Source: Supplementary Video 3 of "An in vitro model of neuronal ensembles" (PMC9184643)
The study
The authors grow dissociated hippocampal cells from E17-18 mouse embryos as 3D cultures, either as networks of interconnected spheroids (MoNNets, on PDMS molds) or as separate spheroids in agarose micro-molds (400 µm wells), and record neuronal activity by calcium imaging.

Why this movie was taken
It shows the isolated, unconnected spheroids, the comparison for MoNNets. No drug treatment is mentioned; the cells are probably wild-type CD-1. Neurons express the calcium sensor GCaMP6f from the synapsin promoter (AAV), shown in grey, brighter when calcium rises. Wide-field fluorescence, recorded at 30 frames per second at 37 °C; only part of each recording is shown. Three panels, left to right, are labelled Phase I, Phase II and Phase III, three successive culture-age periods (for MoNNets about 10-17, 18-26 and 27-30 days in vitro; the exact ages here are not stated). The round bodies are spheroids. The printed clock runs from 0.00 to 119.91 s. Scale bar 500 µm.

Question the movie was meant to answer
How does calcium activity behave within each isolated spheroid and between separate spheroids, and does this differ with culture age?

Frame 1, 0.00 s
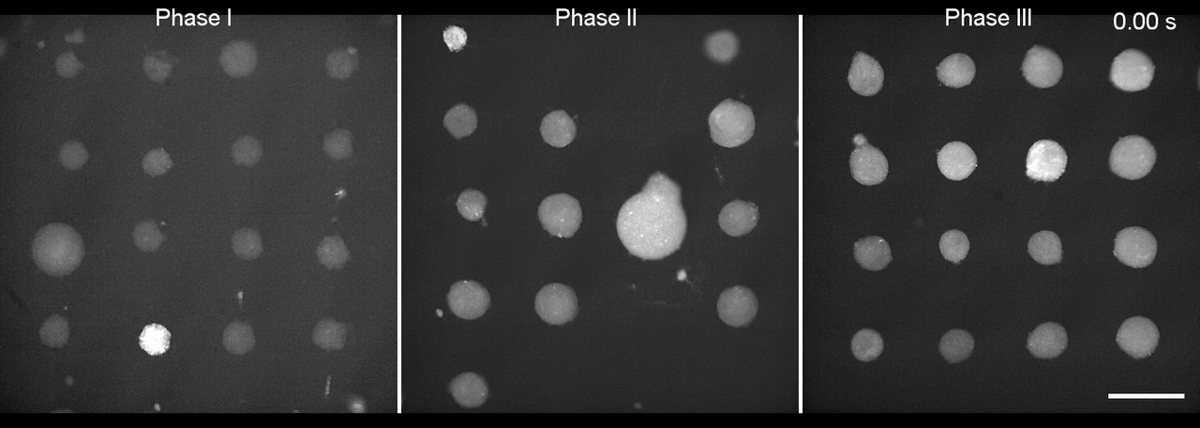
Each round body is a spheroid of embryonic hippocampal neurons, probably with some glia, that reaggregated in its own agarose well. The neurons express GCaMP6f. When they fire, calcium enters mainly through voltage-gated channels and glutamate receptors, and the sensor brightens; as pumps and exchangers clear the calcium, it dims over roughly a second or more. In other hippocampal cultures, recurrent excitatory synapses recruit most neurons into shared bursts, which end through synaptic depression, inhibition and slow potassium currents. With no axons bridging the wells, each spheroid should set its own burst timing. The movie tests that, and whether it changes with culture age.

At this moment most spheroids look quiet, their neurons giving a dim, even baseline. A single Phase I spheroid is bright throughout while its neighbours stay dim, as expected if its whole population is caught in a burst that cannot spread. One Phase III spheroid and a small Phase II one also stand out, but a single frame cannot separate a calcium rise from strong sensor expression or unhealthy, calcium-loaded cells. The higher baseline in the older panels could reflect sensor accumulation or display scaling. The large pear-shaped Phase II body is probably a fusion of aggregates, giving its neurons a larger shared network.

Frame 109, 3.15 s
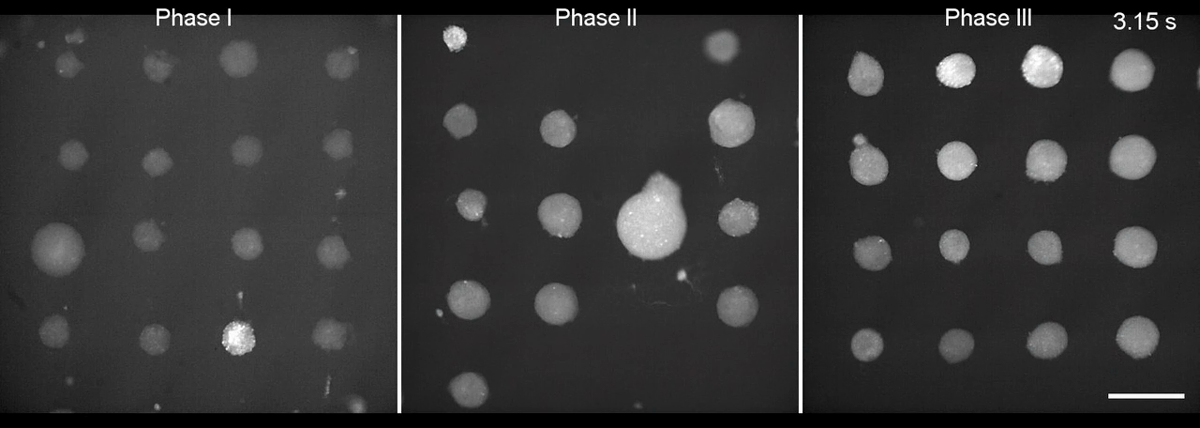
Separate spheroids are firing whole-population bursts at their own times. The Phase I spheroid that was bright at the start cleared most of its calcium within about two seconds, confirming a burst. As it faded it became speckled, probably because its neurons differ in calcium load, clearance or sensor level. Its row neighbour then went from baseline to bright throughout between 1.05 and 1.68 s, and was already fading by 3.15 s. That fast rise and slower fall fits recurrent synapses recruiting neurons together, followed by calcium extrusion and sensor unbinding.

One Phase II spheroid rose and subsided on its own. In Phase III, the spheroid bright at the start recovered, then two adjacent ones in the top row lit up within about half a second of each other. With no visible bridges, and diffusion between wells probably far too slow, these sequences are more likely coincidence than spread, though repeats are needed. The small Phase II spheroid stayed bright, so its signal was not a brief burst.

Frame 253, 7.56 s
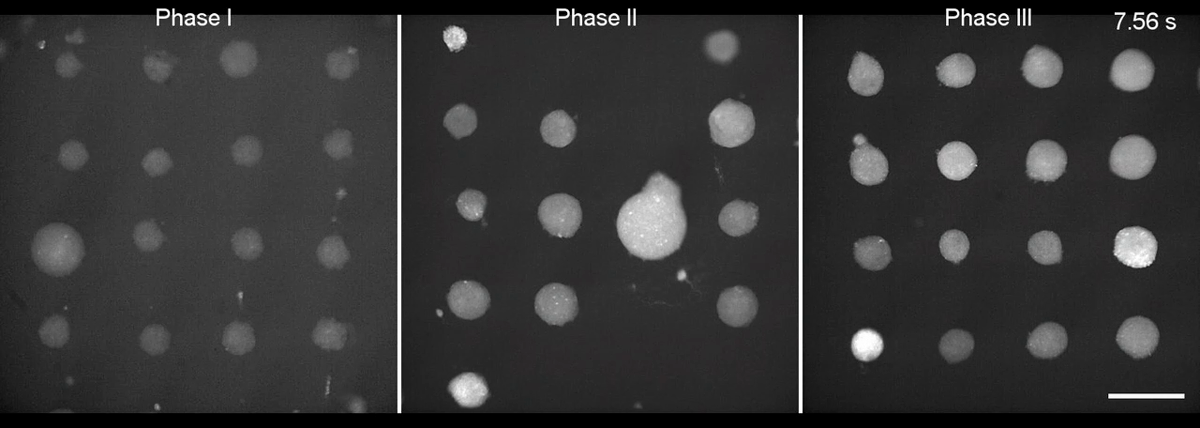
New bursts begin in spheroids whose neighbours stay at baseline, so each neuronal network still appears to set its own timing. In Phase II, a lower-row spheroid fired by 3.99 s and was near baseline by 6.93 s; the bottom one then ignited by 7.56 s. In Phase III, two well-separated spheroids fired within about a second while those between them stayed quiet, which argues against a spreading signal. The Phase II ignition, in a different culture, came at almost the same clock time, showing how easily chance alignments arise.

Two bursts began as a smooth glow, and speckles sharpened within about a second. Fast calcium entry into the dense neurites, or firing of deeper cells, may precede the peak in surface somata, so speckling is not only a feature of decay, as I implied earlier.

The Phase I spheroid needed until about 6 s to recover, whereas the top-row Phase III pair dimmed mostly within a second. Older networks may terminate bursts sooner, but these are too few events to tell.

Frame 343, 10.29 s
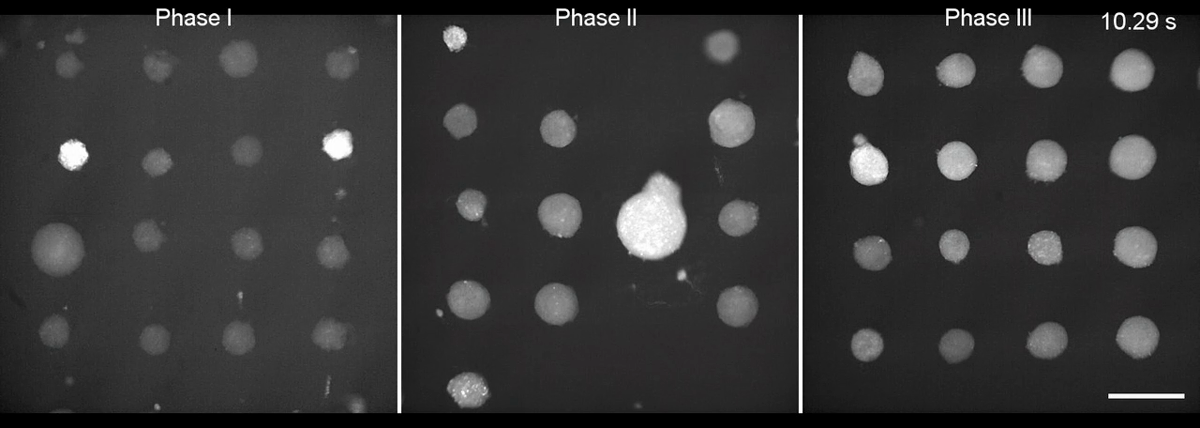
The spheroids keep bursting as separate networks. In Phase I, two spheroids at opposite ends of one row fired about a second apart, while the two between them showed no burst, so no signal visibly travelled along the row. In Phase III, a third-row spheroid ignited by 8.82 s, and the budded one fired between 10.08 and 10.29 s.

The third-row burst repeated the smooth-then-speckled sequence, and its speckles were sharp at peak brightness. This supports early neurite or deep-cell calcium preceding the surface somata, though the cell types remain unresolved.

Burst length varies even within Phase III: the lower corner spheroid stayed bright until about 8.4 s before dropping, whereas the third-row one was fading within about a second. Local synaptic depletion, inhibition or potassium currents may therefore set the duration in each network.

The fused Phase II body ignited too. It rose within about half a second after 9.24 s, with its main mass and narrow lobe brightening together, and is at its peak now. The neurons of both parts therefore probably form one network, recruited almost as fast as in the smaller spheroids. Its high baseline leaves little display range, which makes a full burst look modest.

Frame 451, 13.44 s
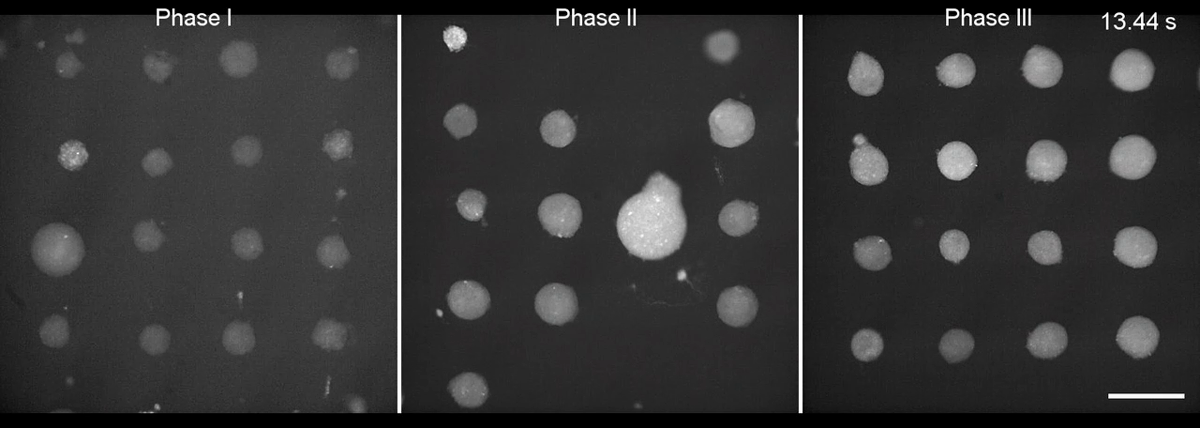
The spheroids are mainly clearing calcium now, each at its own rate, and no new sustained whole-population burst begins. In Phase I, the two spheroids that fired in the same row recover differently. The left one is speckled by 11.34 s but still above baseline at 13.44 s, while the right one stays bright past 11.34 s, then falls to near baseline. Such crossing decays fit independent networks, probably differing in how long residual firing persists.

Phase I's large spheroid produces a different event at 12.18 s: it brightens throughout within about 0.2 s and loses half of that rise in the next 0.2 s. Its neurons probably fired one synchronous volley that recurrent excitation did not sustain.

In Phase III, the budded spheroid peaks near 10.71 s, turns speckled by 11.34 s and is mostly dim by 11.97 s. That is another brief older-culture burst, though the sample remains small.

The fused Phase II body falls almost as quickly, to near baseline by about 12 s, so its larger population also ends a burst within a second or two. The small process-bearing cell or cluster beside it held steady through that burst, giving no sign that it follows the larger network.

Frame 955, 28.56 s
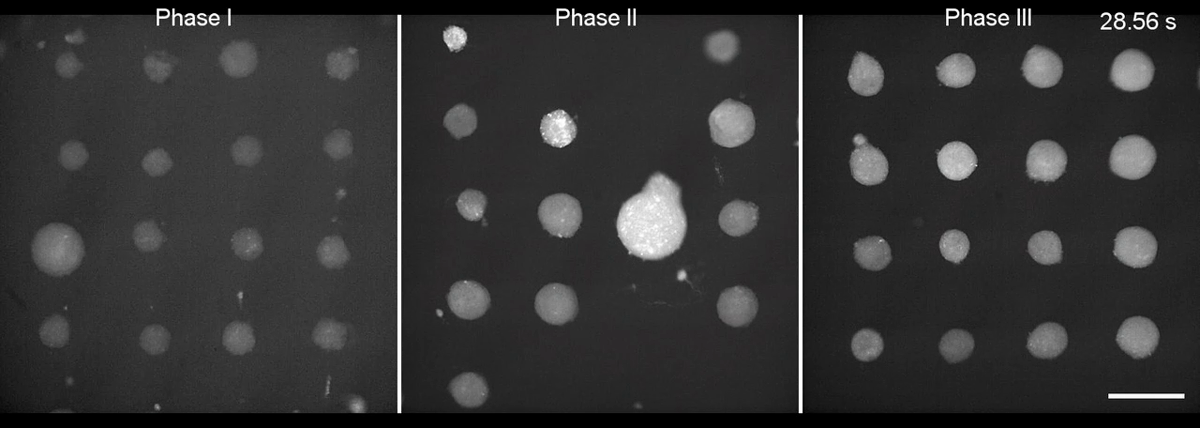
Spheroids keep firing whole-population bursts, and some alignments are tight. In Phase I, two diagonal neighbours both ignite at 22.89 s, within one 0.2 s step, while the spheroids next to both stay dim. They fade unequally, the third-row one retaining more speckled signal by 26.04 s. At 24.99 s one Phase II and one Phase III spheroid ignite just as tightly although they sit in separate cultures, so such coincidence needs no connection. By 28.56 s the Phase III neurons have recovered while the Phase II ones remain speckled. The two began together, so the older network's burst really was shorter.

Other Phase III networks fire at scattered times: the top-left one and a second-row one near 14.2 s, the top-right one at 19.74 s and the one below it at 23.52 s.

Several Phase I spheroids also brighten weakly for about a second or less, two at the right edge together at 26.67 s. Like the large spheroid's flash, these rises span the whole spheroid, so many neurons probably fire one volley without sustaining a burst.

The small Phase II spheroid bursts from 20.79 s and is back near its bright baseline after about four seconds. I treated its signal as only steady; its neurons can burst on top of that baseline, which probably reflects strong sensor expression. The process-bearing cell or cluster brightens on its own at about 22 s. The fused body bursts again from 27.30 s, some 18 s after its first burst.

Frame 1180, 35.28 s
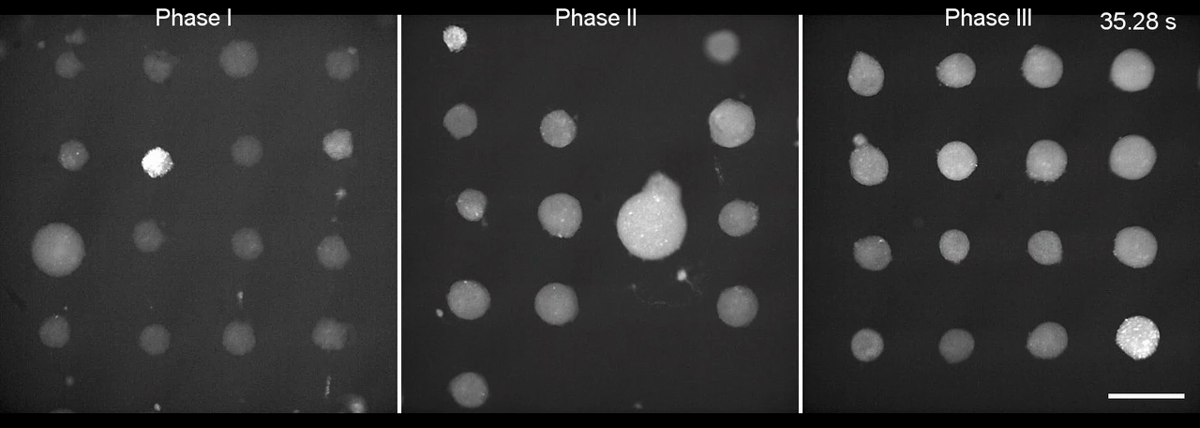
The spheroids still burst on separate schedules, though one Phase I row now has three members active close together. Its second spheroid ignites between 33.18 and 34.23 s and remains bright, while the two end spheroids rise weakly by 35.28 s. The third stays at baseline, and no processes visibly bridge the wells, so coincidence remains likelier than coupling. The weak rises may be early bursts or volleys that will not be sustained.

In Phase III, a top-row network fires by 31.92 s and is near baseline by 33.18 s. The lower-right network also ignites between 33.18 and 34.23 s, matching the Phase I burst in a separate culture, another chance alignment. Its neurons remain raised but dimmer and more speckled at 35.28 s.

The Phase II spheroid that was speckled at 28.56 s rebrightens near 30.4 and 31.7 s before settling around 33 s. Calcium rising again means its neurons fired repeatedly, so prolonged firing, more than slow clearance, stretches this burst to about seven seconds. The fused body is near baseline again by about 30 s, its second burst as short as the first.

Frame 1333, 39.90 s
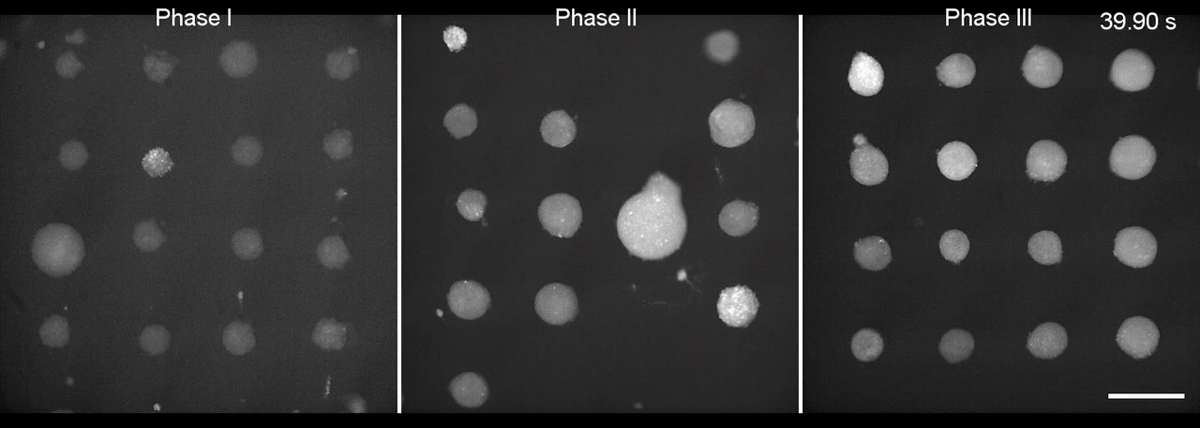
The spheroids go on bursting on separate schedules, and the two weak rises in the Phase I row now have different outcomes. The right-end one was an early burst: its neurons are at full brightness by 36.12 s and near baseline by about 39 s. The left-end one fades by 36.96 s without igniting. It had brightened across the whole spheroid, so many of its neurons probably fired, but recurrent excitation did not sustain them. The third spheroid stays quiet throughout.

The second spheroid decays far more slowly, still speckled at 39.90 s, so burst length differs more than twofold within one young culture, probably reflecting how long firing persists as well as age. The Phase I lower-right corner network produces only a modest, brief rise near 37.59 s, also spheroid-wide.

In Phase III, the lower-right corner network drops sharply by 36.12 s, and a second-row one brightens by 36.96 s and subsides within about two seconds. Between 39.27 and 39.90 s, one Phase II and one top-row Phase III spheroid ignite, another chance alignment between separate cultures.

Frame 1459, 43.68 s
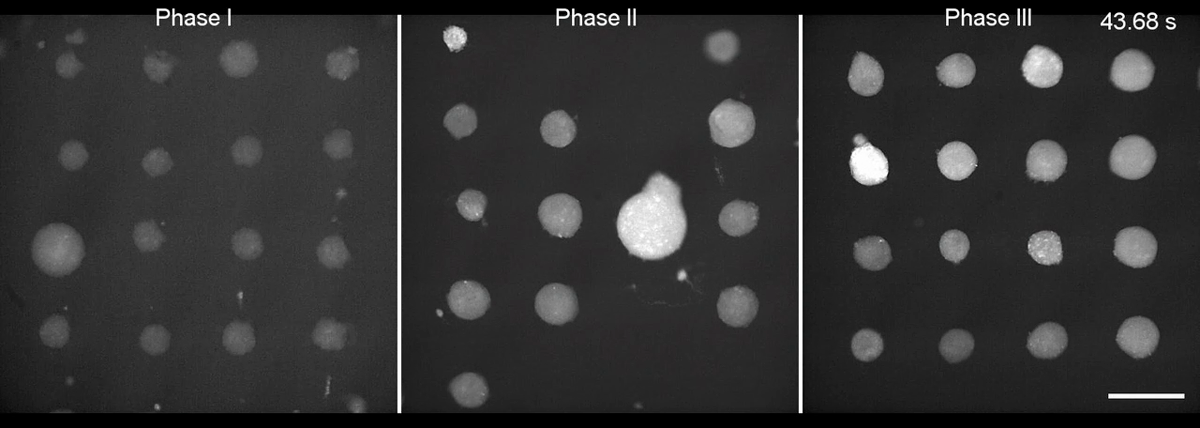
The Phase III spheroids are in a busy stretch, with five firing or igniting within about four seconds, yet activity jumps around the array instead of spreading. The top-left network drops by 41.16 s, when the top-right one is bright while the two between them stay quiet. A third-row network ignites by 42.42 s, then the budded spheroid and a top-row one, not direct neighbours, both light up between 43.05 and 43.68 s. Independent networks would produce such clusters by chance. The bud brightens weakly together with its parent, as it did near 10.3 s, so its cells probably belong to the same synaptic network.

The third-row burst again sharpens into speckles before fading.

The Phase II and Phase III bursts that began together by 39.90 s end at similar times: the Phase III neurons are mostly dim by about 41.4 s and the Phase II ones by about 41.8 s. The older burst is only slightly shorter here, unlike the pair that ignited together at 24.99 s, so duration also varies within Phase II.

The fused Phase II body ignites again at 43.68 s, while the process-bearing cell or cluster had brightened on its own at about 41 s, so the two follow different timings.

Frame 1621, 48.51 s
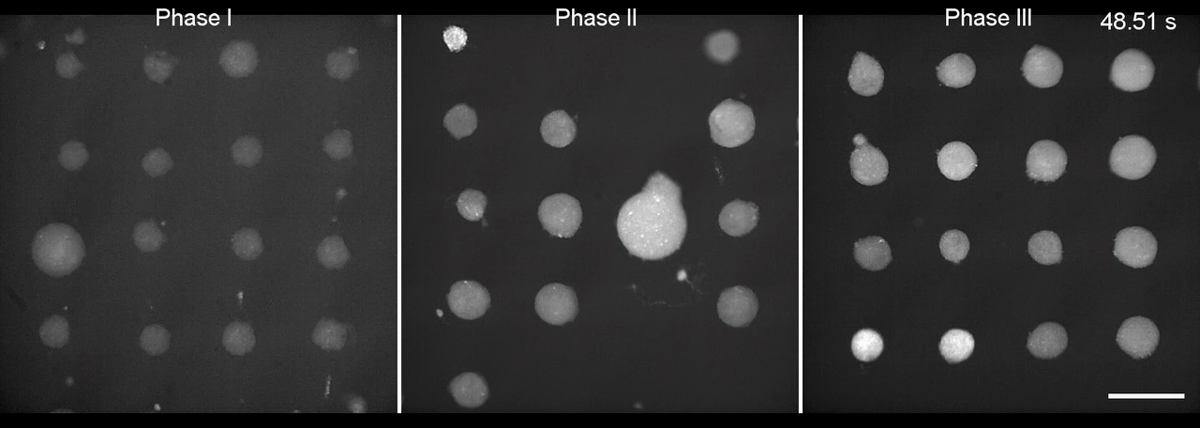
The Phase III networks finish their cluster of bursts, rest for about three seconds, and then two neighbouring bottom-row spheroids ignite within the same 0.2 s, at 48.51 s. The third spheroid in that row stays at baseline, and no process visibly bridges the pair. The left one had fired alone near 7.4 s, so chance remains the simpler reading. Repeated co-firing of the same pair would be needed to suggest a hidden link. Both are still in the smooth early stage, as in earlier bursts.

The third-row network is close to baseline by about 44.5 s, and the budded one, strongly speckled at 44.52 s, by 45.36 s. Each burst lasted only one to two seconds, again brief for an older culture.

In Phase II, the fused body is near baseline again by about 46 s. Its three bursts so far came 16 to 18 s apart and were nearly identical, so this network seems to keep its own rhythm. The small spheroid bursts from 45.36 s, holds its peak for about two seconds and is nearly back to its bright baseline.

Phase I networks give no sustained burst. One top-row spheroid brightens slowly and weakly from about 43 to 49 s, unlike the fast volleys, perhaps because scattered neurons become active without firing together.

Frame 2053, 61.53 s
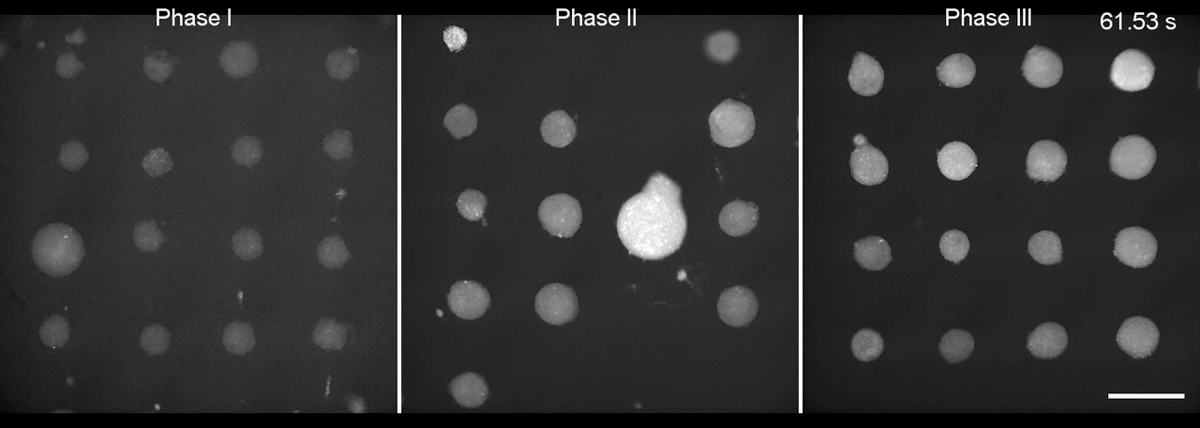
Some networks fire alone and others in loose clusters. In Phase III, the right-end second-row network ignites at 51.03 s and a top-row one at 51.24 s. The second-row network adjacent to the first and diagonal to the second follows at 52.08 s. A lag near one second could suit a weak relay, but both leaders have burst before without that follower, at 23.52 and 31.08 s, so independent timing remains simpler. Another second-row network fires at 56.07 s. In Phase II, a second-row network is at full brightness by 50.82 s and a third-row one by 55.02 s, with quiet neighbours.

The adjacent Phase III pair that fired together is mostly dim by 50.82 s apart from scattered bright cells. It shows no second joint burst here, so a link remains unsupported.

A second-row Phase I network bursts from 57.54 s and is only faintly speckled by 61.53 s. It stays above half-height for about 2 s, shorter than the earlier burst of the same network but still longer than the 1.3–1.5 s of these Phase III bursts. Its left-hand neighbour gives a weak flash at 57.75 s, as it did a second after the earlier burst; two different lags do not establish a link.

The fused Phase II body ignites again at 61.32 s, the same size as before and about 17.6 s after its last burst. The top-right Phase III network is igniting too.

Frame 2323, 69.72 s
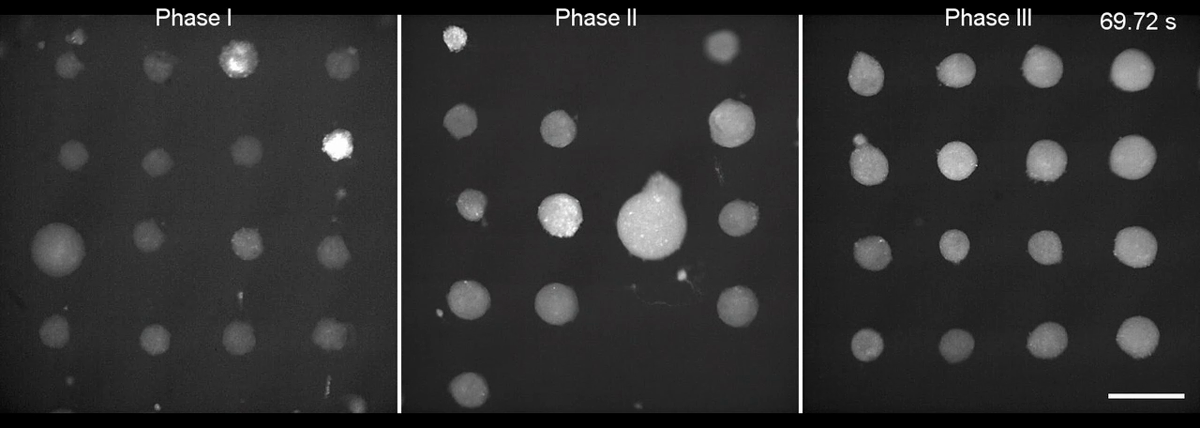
The youngest cultures now show a long whole-population burst. A top-row Phase I network ignites between 63.00 and 64.26 s, stays above half-height for nearly six seconds, and its calcium is still raised at 69.72 s. As it dims, a few patches of neurons stay bright, probably through continued firing, while the adjacent spheroids stay near baseline. In contrast, a third-row Phase III network is speckled at 66.99 s and close to baseline by 68.25 s. This pair fits shorter bursts in older cultures, though the two-second Phase I burst from 57.54 s shows that age alone does not set duration.

The top-right Phase III network recovers by 63.00 s, confirming a short event. The small Phase II spheroid bursts again from 64.68 s. By 69.72 s, a second-row Phase I and a third-row Phase II network have fired. The Phase I network's diagonal neighbour flashes weakly at 69.30 s, in the same 0.2 s step as the bottom-row spheroid with which it burst at 22.89 s. That repeat deserves notice, but both also fire apart, for example near 45.8 and 49.8 s, so coupling is not shown. The fused Phase II body, next to the active Phase II spheroid, shows no matching rise after its own decline, which again argues against local spread.

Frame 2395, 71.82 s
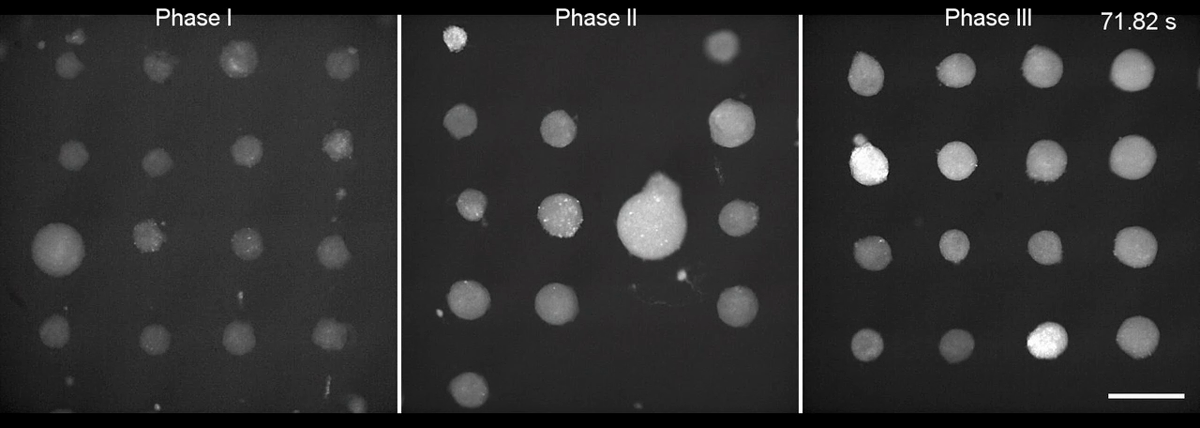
Two older networks ignite on their own while the younger ones mostly recover or give only brief volleys. In Phase III, the budded spheroid goes from baseline to full brightness between 70.77 and 71.19 s, and a bottom-row network follows between 71.40 and 71.82 s. The spheroids between them and beside them stay quiet, so nothing visibly travels across the array. Recruitment within about 0.4 s fits strong recurrent synapses. The bottom-row network is already speckled, so any smooth neurite or deep-cell stage was very short.

In Phase I, the second-row burst falls sharply from about 70.4 s, while the top-row network approaches baseline only now, some eight seconds after igniting. The diagonal neighbour fades without igniting, so its weak rise was a volley and not an early burst. The large third-row spheroid flashes throughout at 71.40 s and is already fading, and two smaller ones rise weakly across their whole extent. Their neurons probably fire together once, but recurrent excitation does not hold them active. The Phase II third-row network decays to scattered bright cells, while the adjacent fused body barely changes.

